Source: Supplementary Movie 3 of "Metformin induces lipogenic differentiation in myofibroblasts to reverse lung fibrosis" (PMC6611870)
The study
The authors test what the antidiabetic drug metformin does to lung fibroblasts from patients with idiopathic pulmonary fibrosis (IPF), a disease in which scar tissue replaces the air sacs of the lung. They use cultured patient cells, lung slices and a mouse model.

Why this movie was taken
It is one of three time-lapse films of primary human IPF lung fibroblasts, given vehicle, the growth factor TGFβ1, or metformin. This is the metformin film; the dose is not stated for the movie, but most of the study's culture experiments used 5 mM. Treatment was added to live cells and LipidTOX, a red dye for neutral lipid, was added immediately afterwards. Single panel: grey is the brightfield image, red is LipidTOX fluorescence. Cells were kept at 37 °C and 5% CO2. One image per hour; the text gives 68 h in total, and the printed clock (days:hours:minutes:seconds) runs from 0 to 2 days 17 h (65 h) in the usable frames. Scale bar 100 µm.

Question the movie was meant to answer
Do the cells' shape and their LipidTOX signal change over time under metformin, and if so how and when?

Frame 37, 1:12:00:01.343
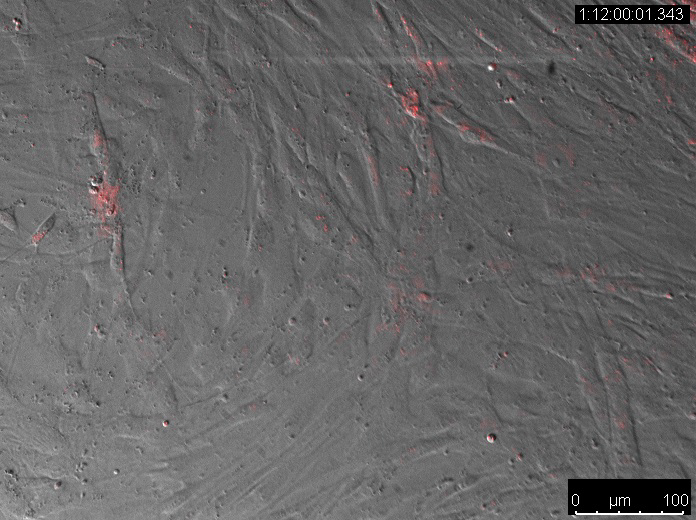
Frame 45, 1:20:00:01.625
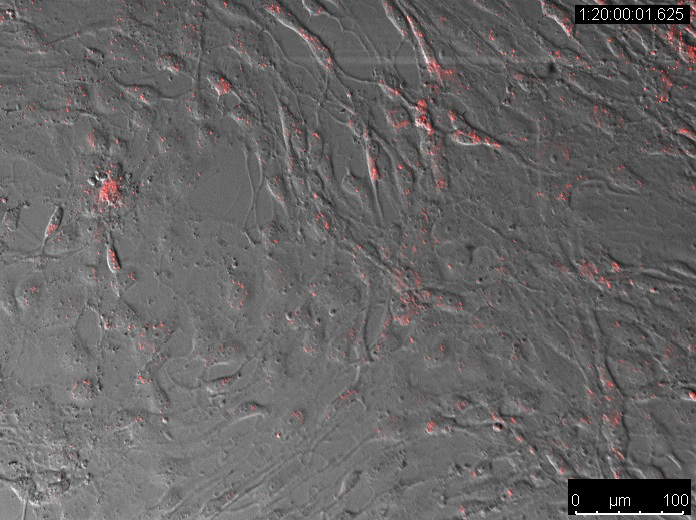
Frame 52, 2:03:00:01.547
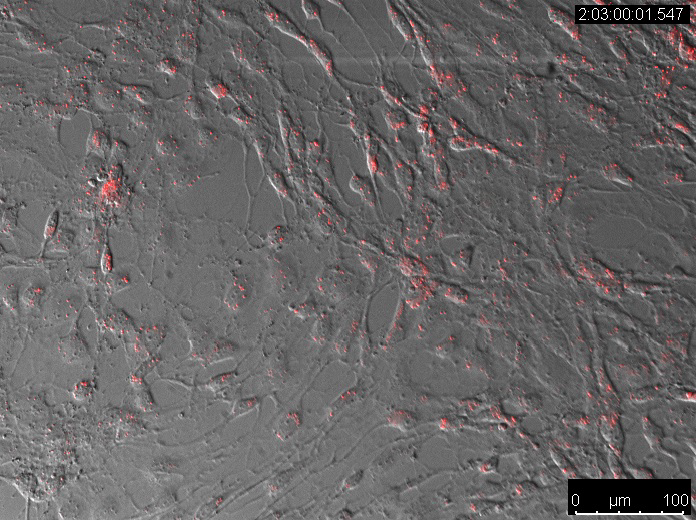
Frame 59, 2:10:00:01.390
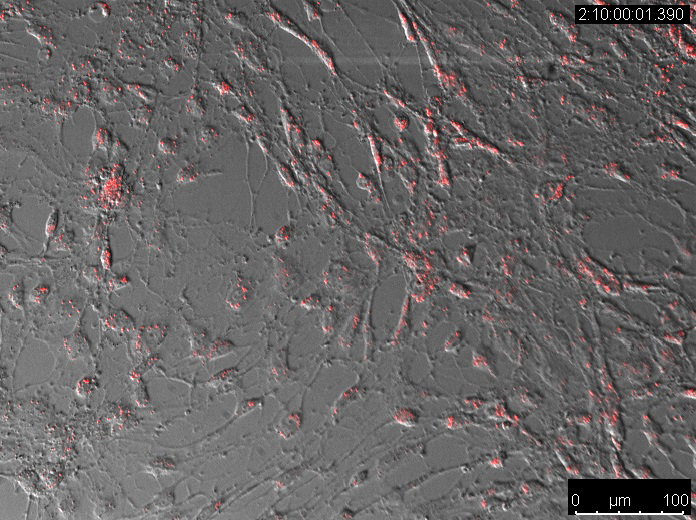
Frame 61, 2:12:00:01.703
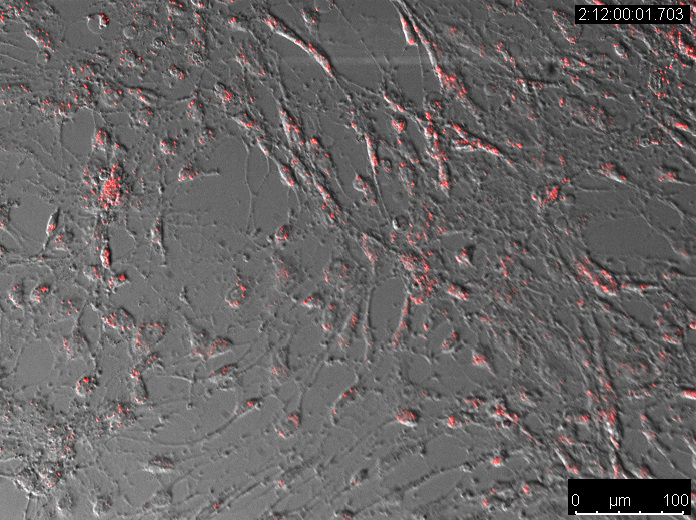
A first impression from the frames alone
Near-synchronous retraction after almost 40 h of independent behaviour suggests a culture-wide threshold, such as nutrient exhaustion or acidification. Seen: for almost 40 h cells round, divide, turn and respread one by one. Between about 39 and 44 h many separate cells lose lamellae within a few hours of each other and do not recover. Established: blocking respiration increases glucose use and lactate output. No medium change is described. Inference: a shared environmental trigger, such as glucose falling below need or pH dropping, fits a late, synchronous onset better than each cell responding to the drug at its own pace. A slow gene programme with a common start is the main alternative. If a threshold is the cause, the shape change is conditional on the medium and not a direct metformin phenotype.

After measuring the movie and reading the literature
Metformin-treated scar cells retract together at 38–45 hours
In one film of lung scar-forming cells given metformin, the cells slow down from about 30 hours and then 86 of 120 small image areas show them pulling in between 38 and 44 hours, almost always for good, while the untreated and TGFβ1 films do not show this; whether used-up medium or the drug itself is the trigger was not tested and cannot be told.

The cause proposed by the first reader was not tested and cannot be tested on this film: no glucose, pH, medium renewal or viability measurement exists. What can be checked is the event, and it is there.

Fibroblasts under metformin move freely for a day, then slow: residual movement falls from 4.1 px/h at frame 16 to 1.4 at 36, while vehicle and TGFβ1 cells are at 2.7 and 2.2. So the 40 hours before the event are not unchanged. From about frame 39 lamellae withdraw and leave gaps and thin fibres. In 86 of 120 small patches relief rises lastingly between frames 39 and 45, and in 116 of 120 by the end; 1 of those 116 returns. The vehicle film gives 14 and the TGFβ1 film 16 of 120 in the same window, about half of all such rises there being reversed. A coarser band, less sensitive to focus, again gives 86 of 120. Among 15 separated sites, 12 visibly begin at about frames 40-45, one is late and two cannot be scored; I chose these by their final relief, unblinded. Against tight synchrony, hinge fits scatter from 34.5 to 42 with a median of 37.5, 77 of 144 patches lack a sharp hinge, and a tail runs to frame 54.

Spotty LipidTOX signal begins to rise in the same hour, frame 39.25. The paper reports only lipid accumulation after 48 h, sees none in fixed cells at 48 h, and does not describe the retraction.

A medium threshold is possible. Metformin suppressed breast cancer cells in low-glucose medium only without renewal, and prior slowing without a wave fits a shared, progressive cause. But direct drug action from a common start predicts the same picture, and stromal cells changed daily into fresh medium also respond to 1-10 mM. High-glucose medium was not exhausted in 72 h, and this paper gives neither glucose nor volume. Against toxicity, cleaved PARP1 was not significantly raised in three patients and fixed metformin cells look intact at 72 h. Noggin blocks the lipid-gene response, which speaks for a signalled programme rather than mere collapse.

I put drug-induced stress at about 0.65, a medium trigger at about 0.25 of the whole, and a lipogenic shape change at about 0.25. Renewing medium at constant metformin at 30-36 h, with a viability dye, would decide. The result covers one field of one metformin film, at a dose not stated.

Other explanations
1) Medium threshold (the reader's idea), ~0.25. For: late common onset, no x or y trend, prior slowing, no medium change described, precedent for medium dependence. Against or missing: DMEM glucose and volume not given; high-glucose medium still above 3 g/L at 72 h in MDA-MB-231, so exhaustion needs low glucose; acidification stays open. Vehicle film does not retract, so any threshold must be hastened by the drug. Decisive tests cannot be run on the film.
2) Cumulative direct drug action with a common start, ~0.4. For: same picture predicted; effects persist with daily medium change in other cells. Against: no specific support here.
3) Programmed lipogenic conversion with shape change (the authors' frame), ~0.25. For: red spots and retraction start in the same hour; noggin blocks the PLIN2 and PPARG rise, so the lipid programme is signalling-dependent (Fig. 7). Against: no lipid gain in fixed cells at 48 h; near-immobility and debris in the film.
4) Mechanical chain reaction, ~0.05. Against: no onset trend with x (-0.06) or y (0.12) among 67 patches; separated flat cells retract too.
5) Stage, incubator, focus or light, ~0.05. For: stage jump at frames 39-40. Against: coarse-band result unchanged, similar jump in vehicle without effect. Not proven that the three films share one run: timestamp reading unreliable.

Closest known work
PMC4852933 (opened): nearest. Metformin suppresses MDA-MB-231 over 48-72 h only if low-glucose medium is not renewed; glucose about 0.1 g/L at 72 h, below detection with metformin. Same: metformin effect conditional on medium, same time scale. Different: cancer cells, end points, no hourly onset or shape. Left as new: an hourly onset of retraction in one field of IPF fibroblasts, with slowing before it; not the mechanism.
PMC4430655 (opened): 1-10 mM metformin alters stromal cells and Balb/3T3 fibroblasts by 48-72 h with daily medium change; favours a direct effect.
PMC9299382 (opened): 5 mM lowers medium glucose in 24 h in C2C12.
PMC11209726 (opened): WI-38, no viability difference between metformin and TGFβ1.
PMC4177919, PMC4073054 (abstracts), PMC6302548, PMC4741930 (abstracts): not opened; low glucose or acid handling and metformin in cancer cells.

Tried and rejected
Smooth-area fraction did not detect the visible gaps (0.015 to 0.017) and was discarded. Digit reading of timestamps was unreliable, so its null correlation says nothing. First registration call failed. Travelling wave: no correlation. Coarse 60-px grid: texture onsets mostly frames 40-48, some missing or in the high 50s; its red onset was missing or late in many patches, so lipid timing rests on the field average. My earlier statement that no patch recovers was wrong: 1 of 116 or 3 of 113 do. Patch-threshold measure also fires in controls at 12-13% in the same window.

